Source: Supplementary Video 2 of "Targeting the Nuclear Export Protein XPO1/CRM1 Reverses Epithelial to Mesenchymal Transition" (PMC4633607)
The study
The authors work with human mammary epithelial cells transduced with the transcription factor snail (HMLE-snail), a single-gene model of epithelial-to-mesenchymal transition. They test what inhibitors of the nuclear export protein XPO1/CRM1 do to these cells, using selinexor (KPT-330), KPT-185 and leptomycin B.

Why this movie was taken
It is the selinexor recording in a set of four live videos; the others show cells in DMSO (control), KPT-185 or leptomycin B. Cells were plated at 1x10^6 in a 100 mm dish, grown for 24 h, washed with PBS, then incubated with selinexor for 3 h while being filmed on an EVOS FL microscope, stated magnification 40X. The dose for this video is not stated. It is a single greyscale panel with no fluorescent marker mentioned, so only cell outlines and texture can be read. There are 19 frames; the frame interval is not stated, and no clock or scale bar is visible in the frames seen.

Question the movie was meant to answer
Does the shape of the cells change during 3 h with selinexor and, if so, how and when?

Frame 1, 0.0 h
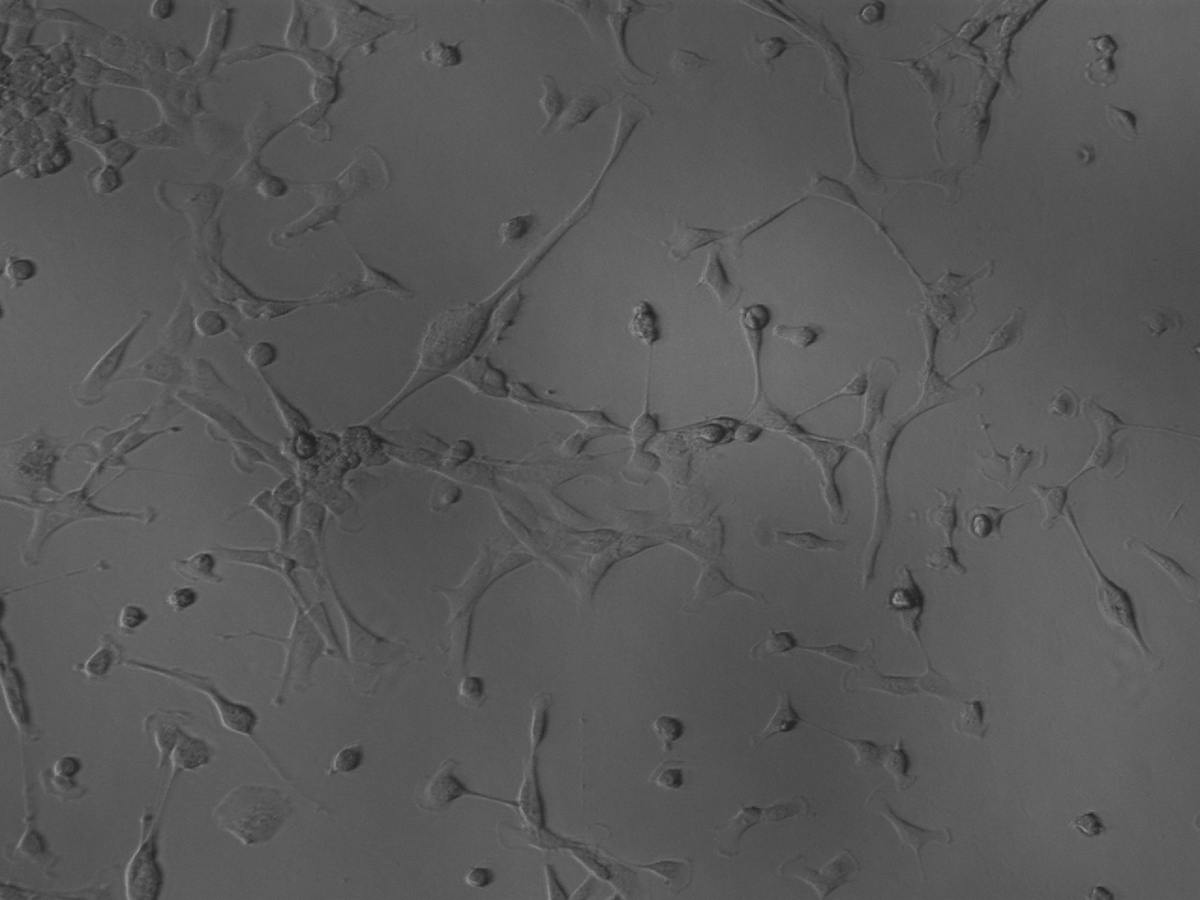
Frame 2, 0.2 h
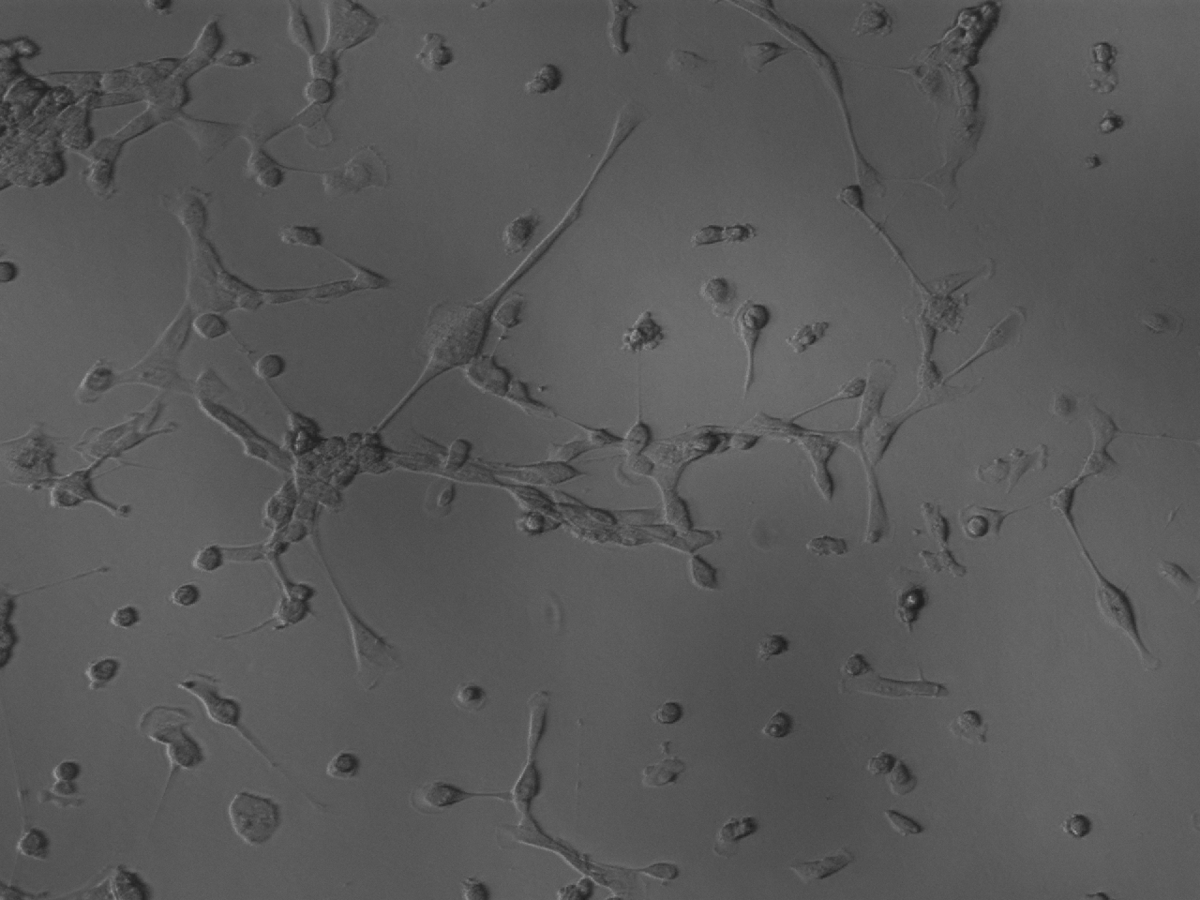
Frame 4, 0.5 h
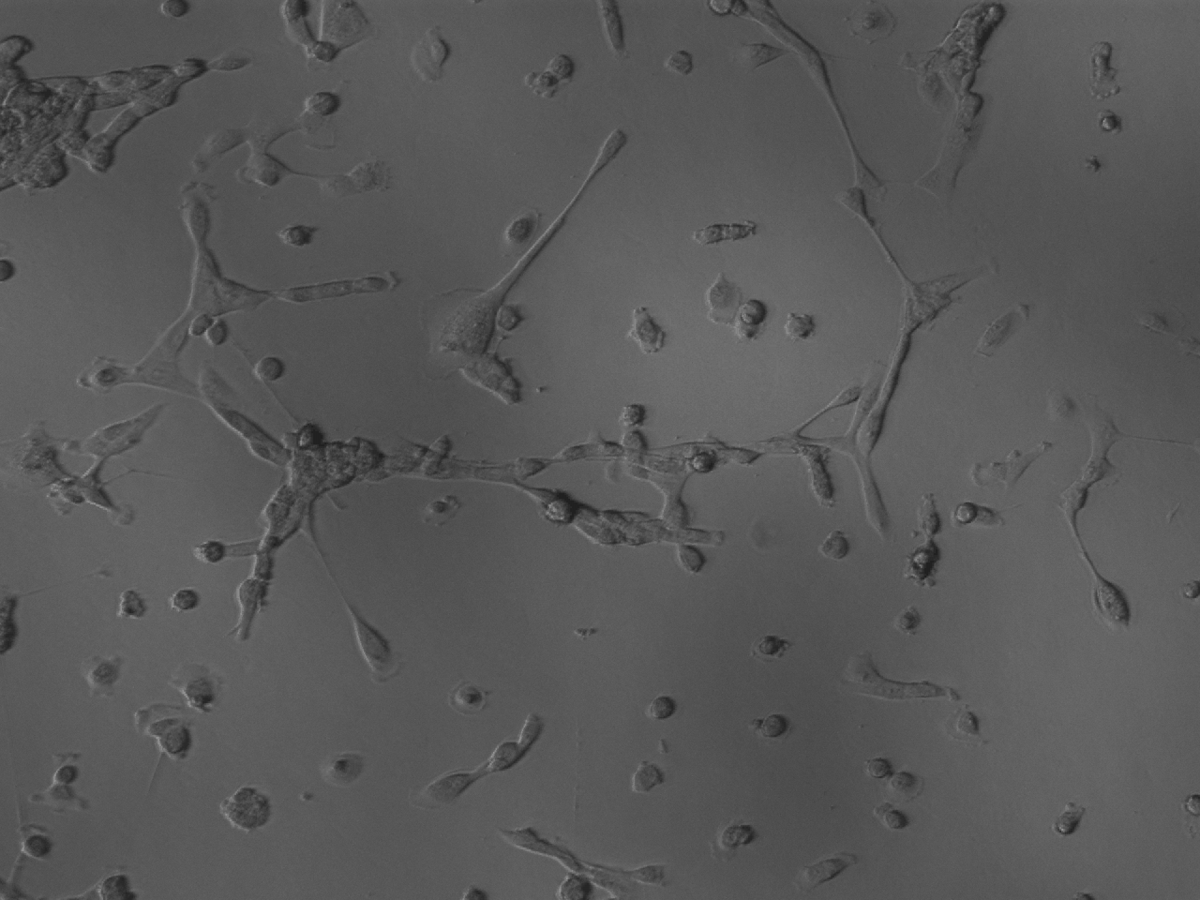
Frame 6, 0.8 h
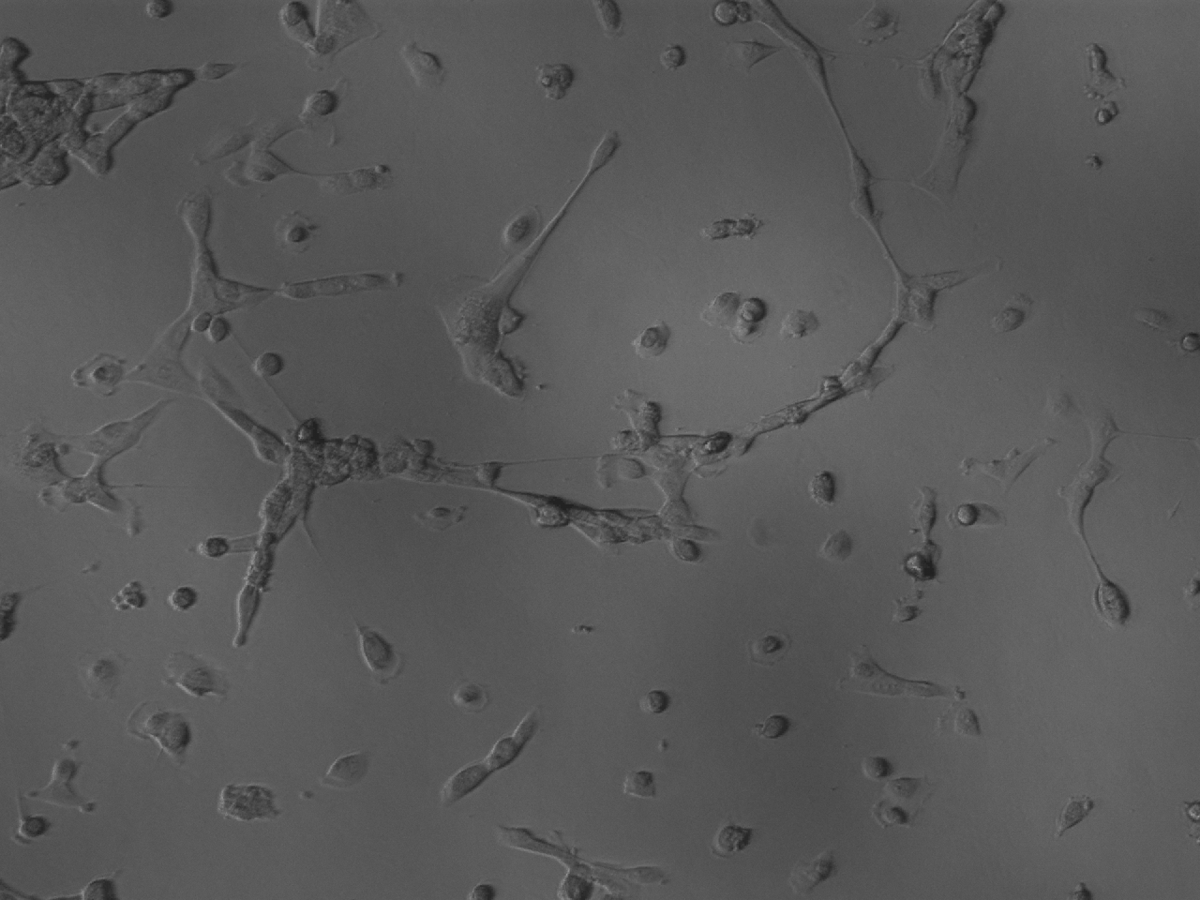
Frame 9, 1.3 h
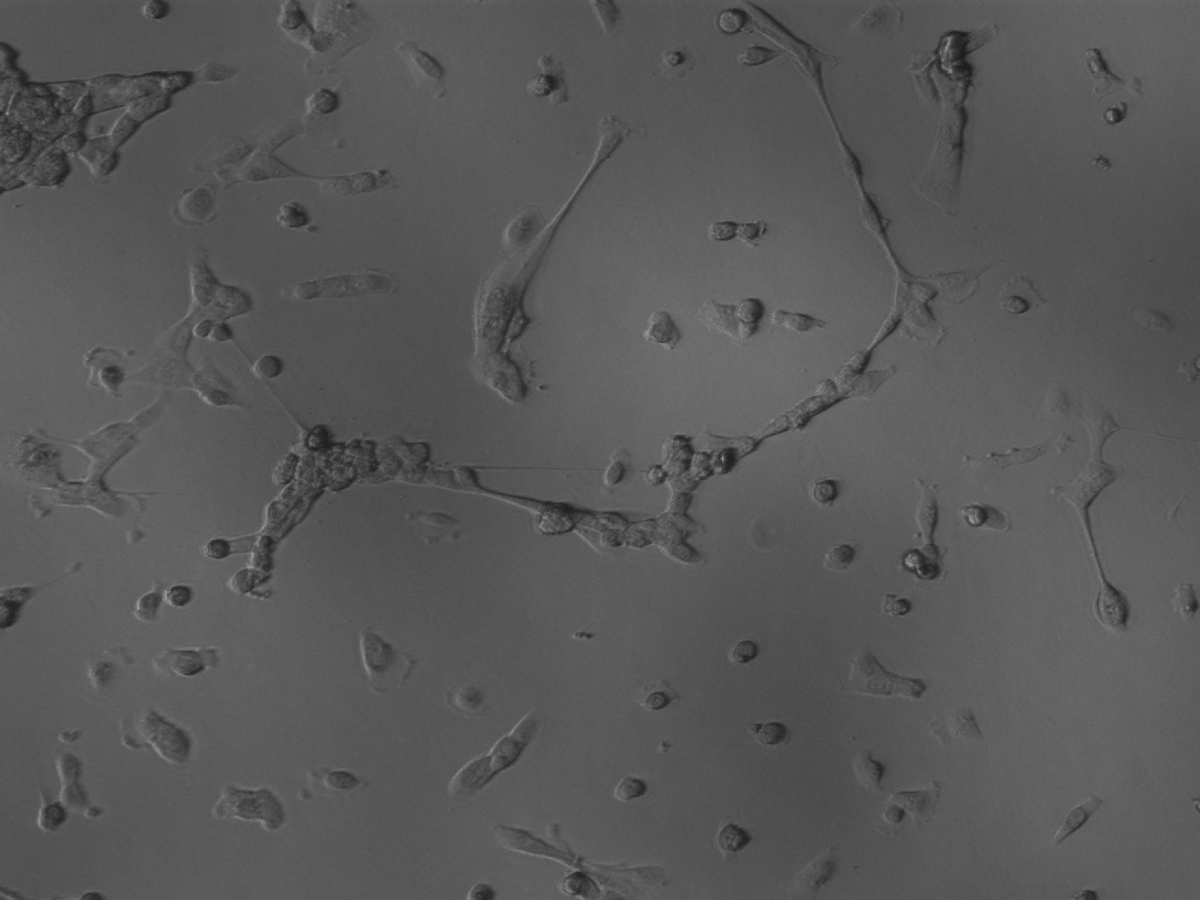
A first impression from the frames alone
Mesenchymal spreading collapses within one interval, before slower network failure. Seen: the thin overlapping lamellae of the central cells gather into a thick cord and many isolated spindles become short or round between the first two frames. Covered area falls by roughly 15%, against roughly a quarter over the whole movie. Per the earlier notes, both other XPO1 inhibitor movies also retract early and DMSO does not. Known: snail-dependent gene expression and new junction assembly usually take longer. Inference: an early effect on contractility or adhesion, perhaps through mislocalised cargo acting on Rho/myosin signalling, precedes any transcriptional reversal. An unusually long first gap, or handling that differed between dishes, remains a real alternative because intervals are not stated.

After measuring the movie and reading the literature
Cells retract at once; cause untested
In one filmed dish, spread breast-derived cells given selinexor pull in sharply between the first two frames and then shrink more slowly, but the real time between frames is uncertain and no test shows whether the drug's target, the dosing or the handling is responsible.

Tests that would settle the cause are missing: no matched solvent, inactive KPT-301, C528S cells or timestamps at the start of filming. So the movement can be confirmed but its cause cannot.

In the one selinexor dish, overlapping lamellae around the central hub draw into a cord between frames 1 and 2. Covered area falls 15.6% in that interval and 32% over the movie. Thresholds change this to 12-16% and 30-33%. Networks lose 21% of their area in the first interval and 8% in the next; isolated objects 18% and 4%. Counts of single cells are less striking: 4 of 17 isolated objects lose more than a fifth (then 1 of 34), 2 of 5 elongated ones (then 0 of 9). By eye 8 of 10 spread cells or chains in one region retract. Against this, a tracker restricted to small objects saw 2 of 15 shrink and 2 of 15 grow. Drift, brightness and focus do not explain the change.

Retraction appears early in 2 of 2 other inhibitor dishes: leptomycin 17% in one interval, KPT-185 9% in each of two. The 1 DMSO dish loses about 1-3%, but has 13 frames at an unknown interval.

The clock is doubtful. Supplementary Figure 1 shows the leptomycin field at '3 hrs', and that still matches frame 5 of 19 by eye, with a different stated dose. Either a label or the video's time base is wrong; 'within ten minutes' is not established. This concerns the leptomycin movie directly and selinexor only by extension.

Re-spreading in continued drug first looked like evidence of a passing shock. Counting weakened it: 4 of 16 selinexor objects grew and 2 shrank, and 0 of 2 grew in leptomycin, though some clumped cells do spread by eye. All dishes drift most at the start, as if just placed, and a methanol leptomycin stock is possible; both are indirect.

The paper calls the change mesenchymal-to-epithelial transition at 3 h. CRM1 or snail knockdown also rounds cells, after days, and C528S was tested in MCF-7 for other outcomes at 24-72 h. None tests the first interval. What is left as new is small: the uneven timing of loss and the figure-video mismatch. My commitment: a real early retraction; non-XPO1 dosing or handling about 40%, a timing error about 27%, fast XPO1-dependent contraction about 20%.

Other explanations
(1) Timing error, about 27%. Supplementary Fig. 1 shows the Video 4 field as '0 hrs' and '3 hrs'; by eye the '3 hrs' still matches frame 5 of 19 (faint ring and arc present in frame 5 but not 4, 6 or 19), at 300 nM rather than 500 nM. If that label holds, LMB intervals average about 45 min. AGAINST: it concerns the LMB movie only; a long gap would not by itself make DMSO differ, unless its interval also differs. (2) XPO1-dependent, non-transcriptional contractility or adhesion change, about 20%. FOR: 3 of 3 inhibitors, 0 of 1 DMSO; CRM1 siRNA also gives rounded cells after two rounds of 72 h, so loss of XPO1 can affect shape, though days later and equally for snail siRNA. AGAINST: no mechanistic readout and no early test. (3) Direct transcriptional MET, about 6%: only if the first interval is long. (4) Phototoxicity, density or chance with one dish each, about 7%. (5) Drift, focus or intensity artefact: rejected by measurement.

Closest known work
Nearest: PMC4633607 (source, opened): same cells and drugs, rounding reported and called MET by 3 h. Left as new: only that in the selinexor movie about half of the area loss falls in the first recorded interval, and that a printed '3 hrs' LMB still matches frame 5. PMC6451007 (opened in part): LMB-sensitive tubulin export, nuclear rise after about 10-11 h and none at 2 h in unsynchronised tobacco cells; no acute retraction. PMC4283114 (opened in part): selinexor lowers prostate cancer cell migration and invasion; no acute retraction in the passages read. Abstract only: PMC2806300 (full EMT reversal needs ZEB and Rho inhibition), PMC3376739 (RhoB loss rounds cells), PMC5356594 (C528 resistance).

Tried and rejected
Re-spreading as strong evidence for a passing shock: counted and mostly withdrawn (4 of 16 grew, 2 of 16 shrank in selinexor; 0 of 2 in LMB). Tracking of small isolated objects as a measure of collapse: shows almost none (2 of 15 shrink), because it excludes spindles, chains and networks; retained as adverse evidence. Raw local-variance area made DMSO seem to lose 5-9% at first; flat-fielding removed most of it. Unregistered frame correlation: DMSO 0.06 becomes 0.77 once its 13 px shift is removed. A DMSO cell division could not fix the interval. Figure-to-frame match is by eye, not pixel correlation. Searches for acute XPO1 retraction or handling effects gave no direct precedent; weak evidence of absence.

